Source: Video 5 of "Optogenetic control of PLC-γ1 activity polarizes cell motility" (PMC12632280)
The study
The authors use blue light to recruit the lipid-hydrolysing enzyme PLC-γ1 to the plasma membrane (iLID-CaaX anchor, SspB-tagged enzyme) in Plcg1-null mouse embryonic fibroblasts, and examine enzyme signalling and cell edge movement.

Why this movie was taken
It tests the role of calcium, one of the signals downstream of PLC-γ1. Three columns, one cell each: left, OptoHalo control (HaloTag-SspB without PLC-γ1); middle, OptoPLC-γ1 S345F (a cancer-associated activating mutant) with DMSO vehicle; right, S345F with 10 µM BAPTA-AM, a cell-permeable calcium chelator. Top row: confocal images of the HaloTag fusion labelled with JF646, shown dark on white. Bottom row: pixel maps comparing each frame's cell mask with the mask just before photoactivation (black outline): red, protruded; blue, retracted; tan, common. The dashed blue box is the region lit with a 488-nm laser, about 27 µm wide. Frames are about 15 s apart; the clock (mm:ss) runs from 00:00 to 20:12. Scale bar 20 µm.

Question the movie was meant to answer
How do the cell edges behave during local illumination in each condition, and does chelating calcium make a difference?

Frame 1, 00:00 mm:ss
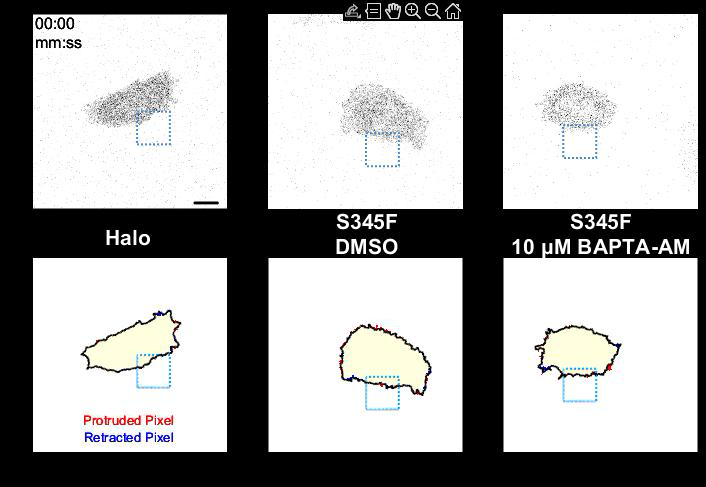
These fibroblasts lack their own PLC-γ1, so any PLC-γ1 signalling must come from the engineered enzyme. Blue light opens iLID, anchored in the plasma membrane by its CaaX tail, so that it binds SspB and pulls the tagged protein out of the cytosol. At the membrane PLC-γ1 cleaves PIP2 into diacylglycerol, which stays in the membrane and can activate PKC, and IP3, which diffuses away and releases calcium from the ER. The S345F mutation probably loosens autoinhibition, so recruitment alone may be enough to drive hydrolysis. Either branch, or PIP2 loss itself, could alter actin assembly, adhesion or myosin contraction at the edge. BAPTA buffers the calcium rise while leaving diacylglycerol production possible in principle; the Halo control tests light and recruitment without the enzyme.

All three cells are at baseline. The JF646-labelled fusions are spread through the cell bodies with no clear enrichment in the box, as expected of a mostly cytosolic pool; the paler centre of the BAPTA-treated cell is probably the nuclear region. Each box covers only a strip of one margin, leaving the rest of the cell as an internal reference. The masks nearly match their outlines, with only scattered edge fluctuations, so no cell yet shows a directed response.

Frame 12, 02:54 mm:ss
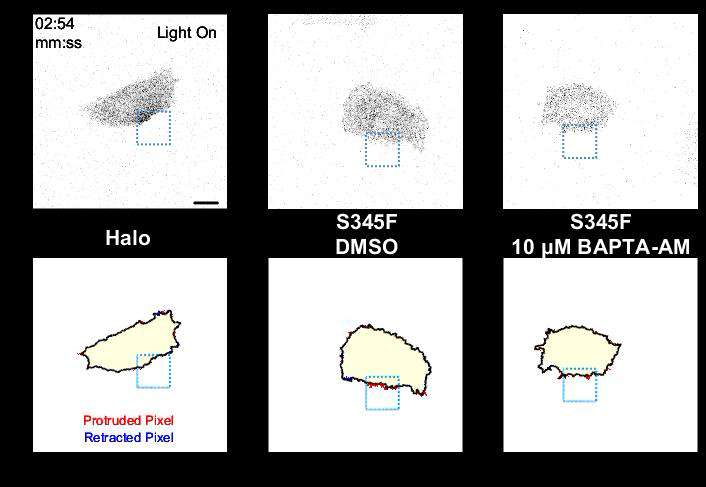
The membrane anchors have just begun capturing SspB. In the Halo cell, which stayed evenly labelled until light came on, the fusion is now concentrated at the illuminated margin. Its arrival within tens of seconds fits a cytosolic pool diffusing in and being trapped on lit iLID. Neither S345F cell shows comparable enrichment; the much larger PLC-γ1 fusion probably diffuses more slowly and is dimmer here, so modest recruitment could be hidden in the noise.

Before light, all three edges only fluctuated. Now the DMSO cell has a thin, nearly continuous protruded rim along its lit edge, while the BAPTA-treated cell has only small patches there. This may be the first local response to PLC-γ1, but it is barely larger than baseline flicker, and the DMSO cell also advances slightly at a corner outside the box. The Halo cell gains no such rim despite the strongest recruitment, so light and membrane crowding alone have not moved its edge so far.

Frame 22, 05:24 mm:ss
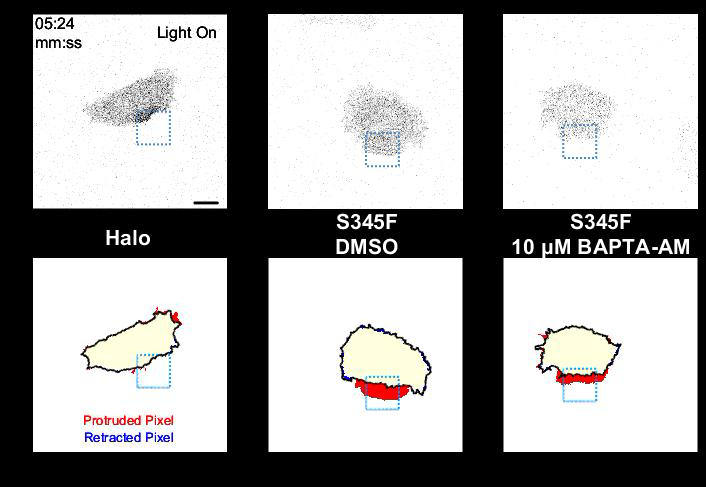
Both S345F cells now push out a broad, local protrusion, so the DMSO cell's faint early rim was the start of a real response. That cell's lit edge advances steadily, about 10 µm in two and a half minutes, a pace that fits a lamellipodium driven by actin assembly. Local changes in myosin could help: fibroblast chemotaxis requires control of myosin IIA by PLC/PKC signalling (PMC7164671). The S345F fusion fills the new lamella and is now about 1.3 times as dense inside the box as in the cell body, so its recruitment has become visible. The front also extends several micrometres past both sides of the box, perhaps because diacylglycerol or recruited enzyme diffuses sideways, or the actin network itself spreads.

The BAPTA-treated cell hesitates, forming a continuous front only after about 04:30, and reaches roughly half that distance. Its fusion is dimmer overall but similarly enriched at the lit margin, so failed recruitment does not explain the lag. If BAPTA is buffering well, protrusion does not strictly require a calcium rise. PIP2 loss or novel PKCs, which respond to diacylglycerol without calcium (PMC3552935), could start it, whereas conventional PKCs also need calcium. The lag could reflect lost calcium, a lower enzyme dose or cell-to-cell variation.

The Halo cell's lit edge stays put despite strong recruitment; its only notable advance is at a distant corner.

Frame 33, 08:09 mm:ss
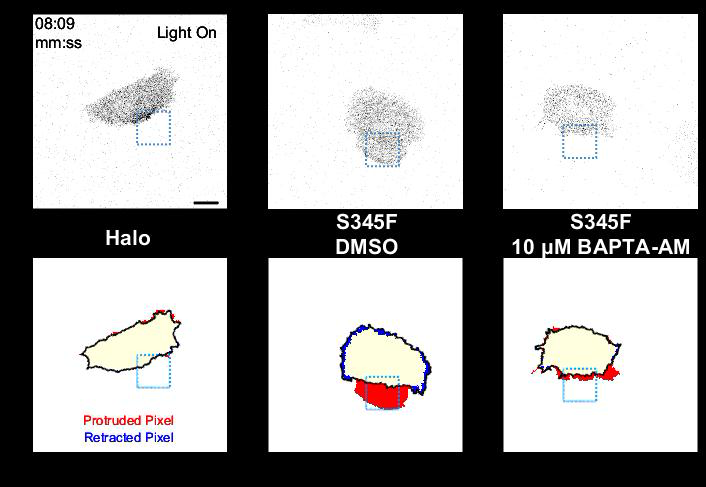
The two S345F cells now diverge: the DMSO cell holds its protrusion while the BAPTA-treated cell loses most of its own. The DMSO lamella, still filled with enzyme, advances another 6 µm or so, nearly to the far side of the box, but almost stalls from about 07:25. Its unlit back and flanks began to draw inward at about 05:40, roughly three minutes after the light came on, and this retraction speeds up even as the front slows. The whole cell is thus starting to polarise, and the rear is not simply moving in step with the front. Myosin contraction is a likely driver, which calcium could promote through myosin light-chain kinase; membrane tension or competition for actin could also contribute.

In the BAPTA-treated cell the lit front peaks near 05:54 at about 6 µm, falls back to a broken strip about 1 µm deep by 07:39, and has only begun to recover by 08:09, while a corner just outside the box keeps protruding. The fusion stays about as enriched at this lit margin as in the DMSO cell, so loss of recruitment is not the obvious cause. Calcium looks dispensable for starting protrusion but may help sustain or focus it, although a dim, thin lamella could be missed by the mask.

The Halo cell keeps its recruited pool with no directed edge response.

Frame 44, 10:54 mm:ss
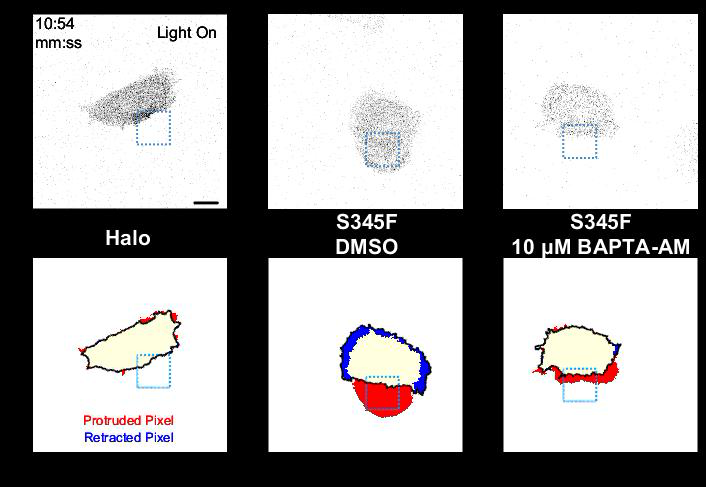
The DMSO cell is turning a local protrusion into movement of the whole body: its front gains another 7 µm while the retracted rim at its back and flanks widens to several micrometres. The two ends do not move in step. The front creeps until about 09:00 while the rear withdraws at its fastest, and only then does the front speed up to about 3 µm per minute. Rear withdrawal therefore cannot just be the back being dragged by an advancing front; myosin contraction probably drives it, and the shrinking rear may release membrane and lower the tension that held the front. The front has now passed the far side of the box, although the enzyme remains densest inside it. Diacylglycerol or still-bound iLID–enzyme complexes could diffuse forward from the lit membrane, or the actin front may partly sustain itself.

The BAPTA-treated cell regains ground, first as an uneven bulge in the lit region, then from about 10:24 as a continuous band reaching around the adjacent corner. The earlier loss was therefore a pause, not failure. Its front remains shallow and its back barely moves even though its fusion is enriched at the lit margin, consistent with calcium supporting protrusion strength and rear contraction.

The Halo cell's lit edge still does not advance; only distant tips fluctuate.

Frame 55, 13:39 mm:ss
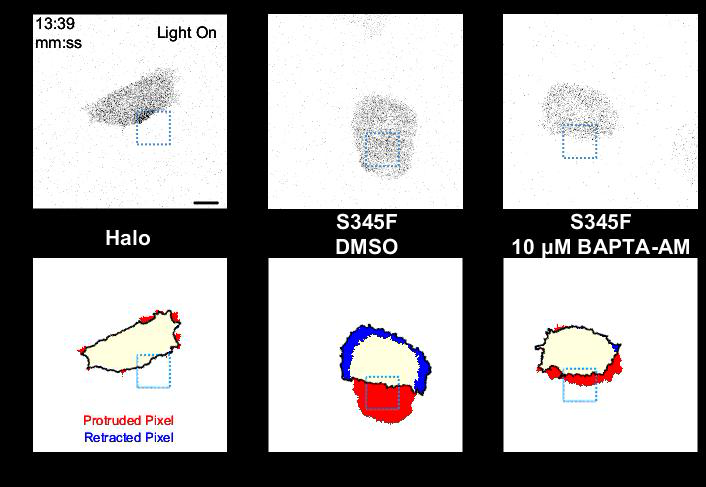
The DMSO cell keeps migrating rather than simply spreading. Its front advances about another 5 µm, a little slower than before, and becomes broader and blunter, while the retracted rim at its back and flanks thickens further. Continued gain at the front with loss at the rear fits coupling through membrane tension or myosin contraction, though a loose one. The slowing could mean that membrane or actin supply is becoming limiting, or that the front has moved beyond the lit membrane where the enzyme is densest.

The BAPTA-treated cell still cannot hold a steady front. Its band thins and breaks near the box around 11:24–12:09, then rejoins into a smooth arc that by 13:39 is nearly 7 µm deep. That is its largest extension so far but barely beyond its first peak, and there is almost no rear withdrawal. The fusion is about 1.3 times as dense at its lit margin as in the body, much as in the DMSO cell, so proportional recruitment is not obviously weaker. Repeated collapse and regrowth with enzyme present suggests that calcium helps stabilise new protrusion, for instance through adhesion, but one cell cannot settle this.

The Halo cell retains its recruited pool and still shows no directed response.

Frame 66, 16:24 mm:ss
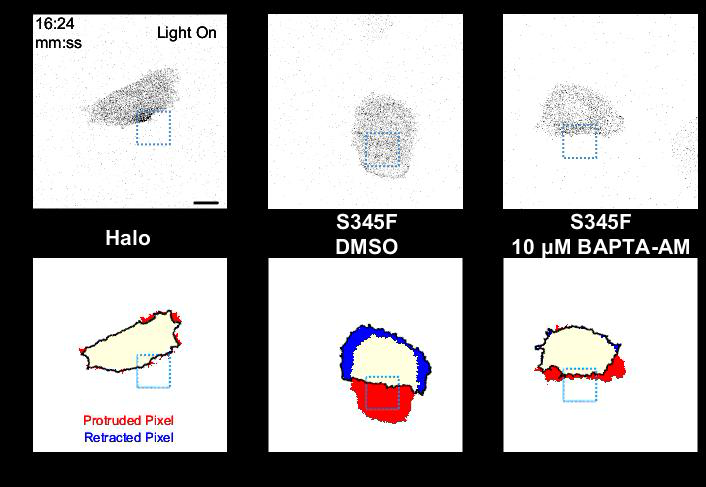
The DMSO cell stops migrating but keeps its polarity. Its front gains essentially nothing over nearly three minutes, and the retracted rim at its back and flanks thickens only slightly. Both ends are quiet together this time, but the rear kept withdrawing through the front's earlier pause, so any mechanical coupling between them is loose. Enzyme remains densest in the lit box, so lost recruitment is not the obvious cause. The front now lies beyond that membrane, where diacylglycerol may be too scarce to drive further advance; PIP2 depletion, membrane tension or signalling desensitisation could also stop it. The fusion looks slightly denser along the extreme front, perhaps where the edge thickens or ruffles.

The BAPTA-treated cell again loses ground where it is lit: from about 13:54 its arc shrinks, reaching a thin, ragged strip by about 15:09, while the lobe at the adjacent corner extends sideways. The fusion is now most clearly denser along the lit margin, so failed recruitment cannot explain this retreat, although a lower total dose still might. Calcium therefore remains a plausible requirement for holding protrusion where the enzyme acts.

The Halo cell still shows strong recruitment without a directed response.

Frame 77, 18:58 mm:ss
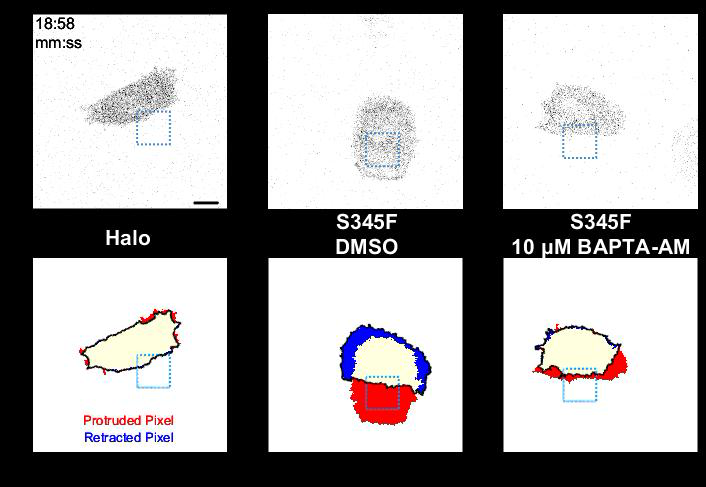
The DMSO cell ends its stall while still lit. Between 16:24 and 17:39 its front gains a further 2 µm or so and the lamella broadens by several micrometres, so neither exhausted signalling nor distance from the lit membrane had permanently stopped it. The light goes off between 17:39 and 17:42, and advance then fades: the front gains under 1 µm more, flattens, and has begun to slip by 18:58. That timing suggests continued enzyme activity was feeding the renewed advance, although this cell has also paused under light. The front stays extended and the rear withdrawn, so shape outlasts recruitment, probably held by adhesions and existing actin.

Release is clearest in the Halo cell: iLID returns to its dark state and drops SspB, and the lit-edge patch fades over about half a minute, in keeping with a half-time near 20 s for iLID in other cells (PMC10393062). The enzyme's enrichment in both S345F cells disappears over about the same time. The Halo edge moves no more on release than on recruitment.

The BAPTA-treated cell makes one more bulge, at the side of the box nearest its corner lobe, which is still growing at 17:39. It roughly halves in depth within 20 seconds of light-off and is a thin strip by 18:27. Similar losses occurred under light, so enzyme release need not be the cause. Its corner lobe persists, as does its weak rear withdrawal.

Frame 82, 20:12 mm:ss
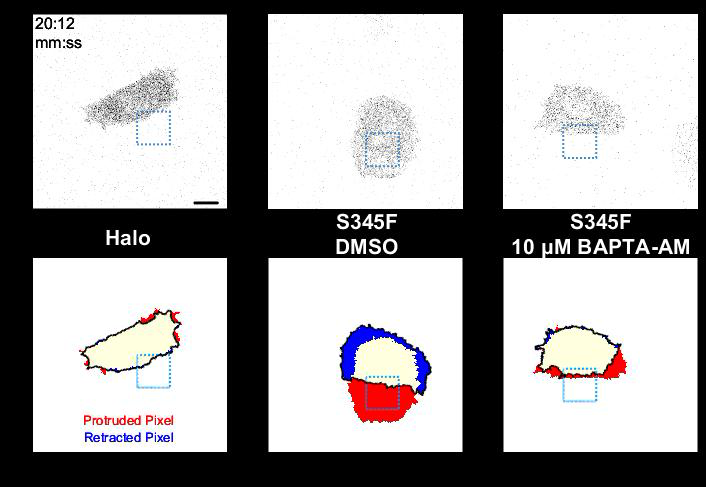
Without recruited enzyme, the DMSO cell starts to relax its front, but very slowly. The leading margin falls back about 2 µm and its corners round off, while the flanks of the new lamella widen slightly. The denser line of fusion at the extreme front also fades, perhaps as a ruffle or thickened edge flattens. This suggests that actin assembly there no longer fully balances retrograde flow and membrane tension. The withdrawn rear does not re-extend, so adhesions and the displaced cell body probably preserve the polarity for minutes after the signal ends.

The BAPTA-treated cell loses about half of the thin strip that remained at its lit edge, leaving a broken line about 1 µm deep; its corner lobe shrinks only slightly. The Halo cell stays evenly labelled and its lit edge still does not move.

Overall, in these single cells, PLC-γ1 can start protrusion with calcium buffered, but sustained advance and substantial rear withdrawal occur only without the chelator. Differences in total enzyme dose or cell shape remain alternatives.

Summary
Blue light opens membrane-anchored iLID, which captures SspB. Captured PLC-γ1 S345F should cleave PIP2 into diacylglycerol and calcium-releasing IP3; neither product is imaged here. By 02:54 the Halo cell has recruited its fusion to the lit margin, and its edge there never advances. In the DMSO cell, a rim at 02:54 becomes a broad lamella by 05:24, probably driven by actin assembly. Its back and flanks begin to withdraw from about 05:40 and keep doing so while the front nearly stalls from about 07:25 to 09:00; by 10:54 the cell is polarised and moving. The front stalls again, about 28 µm out, between 13:39 and 16:24, then gains about 2 µm more by 17:39. The BAPTA-treated cell protrudes later and about half as far (05:24), loses ground by 07:39, regrows, peaks at nearly 7 µm at 13:39 and shrinks again by 15:09, with little rear withdrawal. Light goes off between 17:39 and 17:42, and recruitment is lost over about half a minute. The DMSO front then stops and by 20:12 has slipped back about 2 µm, while the BAPTA-treated cell keeps little at its lit edge except a corner lobe.

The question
The movie answers this partly. The Halo cell's lit edge stays still from 02:54 to 17:39, so light and recruitment alone did not move it. The S345F/DMSO cell protrudes toward the light and withdraws its rear (05:24, 10:54, 16:24). With BAPTA-AM, S345F still starts protrusion (05:24), but it stays shallow and repeatedly collapses (07:39, 15:09). Fusion enrichment at the lit margin is similar in both S345F cells, about 1.2 to 1.5 times the cell body, so weaker proportional recruitment is not the likely reason, though the BAPTA-treated cell is dimmer. A vehicle-treated S345F cell in a companion movie (Supplement 4) started more slowly than this BAPTA-treated cell, yet kept growing and withdrew its rear. Persistence and rear withdrawal therefore distinguish the conditions better than early speed. With one cell per condition here and no calcium readout, the movie cannot establish that chelation caused the difference.

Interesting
1. The DMSO cell's rear starts withdrawing about three minutes after light-on and withdraws fastest while the front pauses (07:25–09:00), before the front speeds up. Rear contraction may free membrane for the front. The sequence is clear; the mechanism is uncertain. Test: image myosin and membrane tension, and inhibit ROCK or MLCK.

2. The DMSO front pauses twice and resumes each time under unchanged light, the second time beyond the box (16:24–17:39); advance then ends within about half a minute of light-off, while the shape largely survives. Pauses may be intrinsic to the actin front, and adhesions may hold shape. Confidence is moderate for the behaviour and low for the causes. Test: repeat light-off during active advance; image diacylglycerol, PIP2 and paxillin.

3. The BAPTA-treated cell loses protrusion in the box while recruitment persists and its corner outside advances (15:09–16:24), and that lobe persists at 20:12. Calcium may help focus or stabilise protrusion, or corners may simply be favoured by cell shape. Confidence is low. Test: many cells matched for expression, with calcium and actin reporters, including BAPTA-treated Halo controls.

